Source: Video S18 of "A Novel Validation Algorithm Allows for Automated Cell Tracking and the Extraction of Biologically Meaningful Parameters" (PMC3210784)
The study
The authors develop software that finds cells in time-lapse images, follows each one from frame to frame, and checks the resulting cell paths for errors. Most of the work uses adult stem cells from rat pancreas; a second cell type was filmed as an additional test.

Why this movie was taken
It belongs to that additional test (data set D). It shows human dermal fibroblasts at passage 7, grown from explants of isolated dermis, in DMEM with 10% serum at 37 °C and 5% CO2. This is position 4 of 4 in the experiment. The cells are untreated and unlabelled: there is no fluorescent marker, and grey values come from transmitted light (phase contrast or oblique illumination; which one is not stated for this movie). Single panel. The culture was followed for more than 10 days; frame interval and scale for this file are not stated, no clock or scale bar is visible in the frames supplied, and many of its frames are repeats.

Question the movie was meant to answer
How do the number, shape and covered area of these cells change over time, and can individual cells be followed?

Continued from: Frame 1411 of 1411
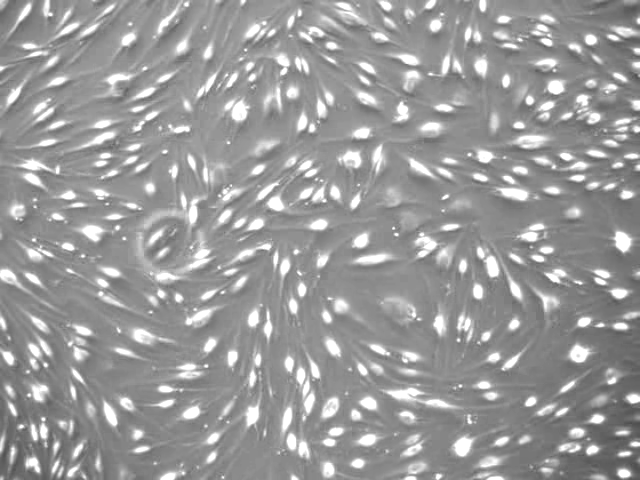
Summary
Fibroblasts crawl by extending a front, pulling the body forward with actomyosin and releasing adhesions at the rear. They divide by rounding, splitting and respreading. These mechanisms come from other work; the movie shows the movements. No clock is given, so times are frame numbers.

About forty isolated cells at frame 1 became about 60 by 181, nearly 90 by 358, 130 by 535, 180 by 712, 240 by 859 and 300 by 1153, through division plus probable immigration. The count then almost stopped rising, at about 315 by 1411. Round-split-respread divisions are visible throughout: at least nine before 181, isolated ones near 541 and 835, and others in crowded places near 883, 1096, 1132, 1324 and 1360. Crowding therefore did not stop the cycle, although net growth levelled off. Long, anchored tails repeatedly outlasted body advance (358–712).

From about 802, neighbours lined up into a stream, then a fan and several local domains. Junctions broke and reformed around 961, and one collision redirected a cell by 1267. Contact or matrix guidance probably sustains this order. By 1411 the bodies were mostly compact and closely packed, with no single common axis.

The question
Largely answered. Number rises about eightfold, then flattens after about 1150; automated counts are probably good to about ten percent, less when cells overlap. Cell bodies are most elongated around 181–358 (median length-to-width about 3.5) and compact later (about 2.0 by 1411). An index of cell-covered area rises from about 5% at frame 1 to 18% at 358, 40% at 712 and 56% by 1111, then stays level; thin lamellae are faint, so the true fraction is higher and uncertain. Individual cells can be followed over short intervals: one lower-left cell was followed from 802 through crawling and division near 982, and both its daughters to about 1111. Crossing, contact and rounding still create false divisions, as in the pairs near 967, 1054 and 1228. Rates per hour cannot be given without the frame interval.

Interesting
1. A broad, flat cell near the centre crept about one cell length between 181 and 358, slowed, and barely moved after about 535; the surrounding pocket persisted to 1411. It might be senescent, with a thin lamella or altered matrix excluding neighbours; the pocket may therefore not be truly bare. Persistence is clear, though continuous identity is only likely and senescence is a guess. Test: membrane label, SA-β-gal, p16/p21 and EdU; ablate the cell and see whether the pocket fills.

2. Alignments met at persistent boundaries, such as the upright column at 1351–1411, instead of merging. Aligned spindle-shaped cells are known to form defects where orientations conflict (PMC8767198). I am moderately sure of the pattern, not its cause. Contact can halt or redirect fibroblasts (PMC4509518), yet one cell here crossed a neighbour near 1225. Test: map orientation and velocity, stain fibronectin, and reseed cells on the decellularised matrix.

3. Some rounded cells stayed undivided and nearly in place for hundreds of frames, while dividing cells were balls for only about ten. Weak adhesion, mitotic arrest, dying, or a thick body inside an unseen thin lamella are possible; their fixed positions argue against loose cells. I am confident only that duration differs. Test: H2B-GFP imaging with phospho-histone H3, paxillin, membrane and death markers.

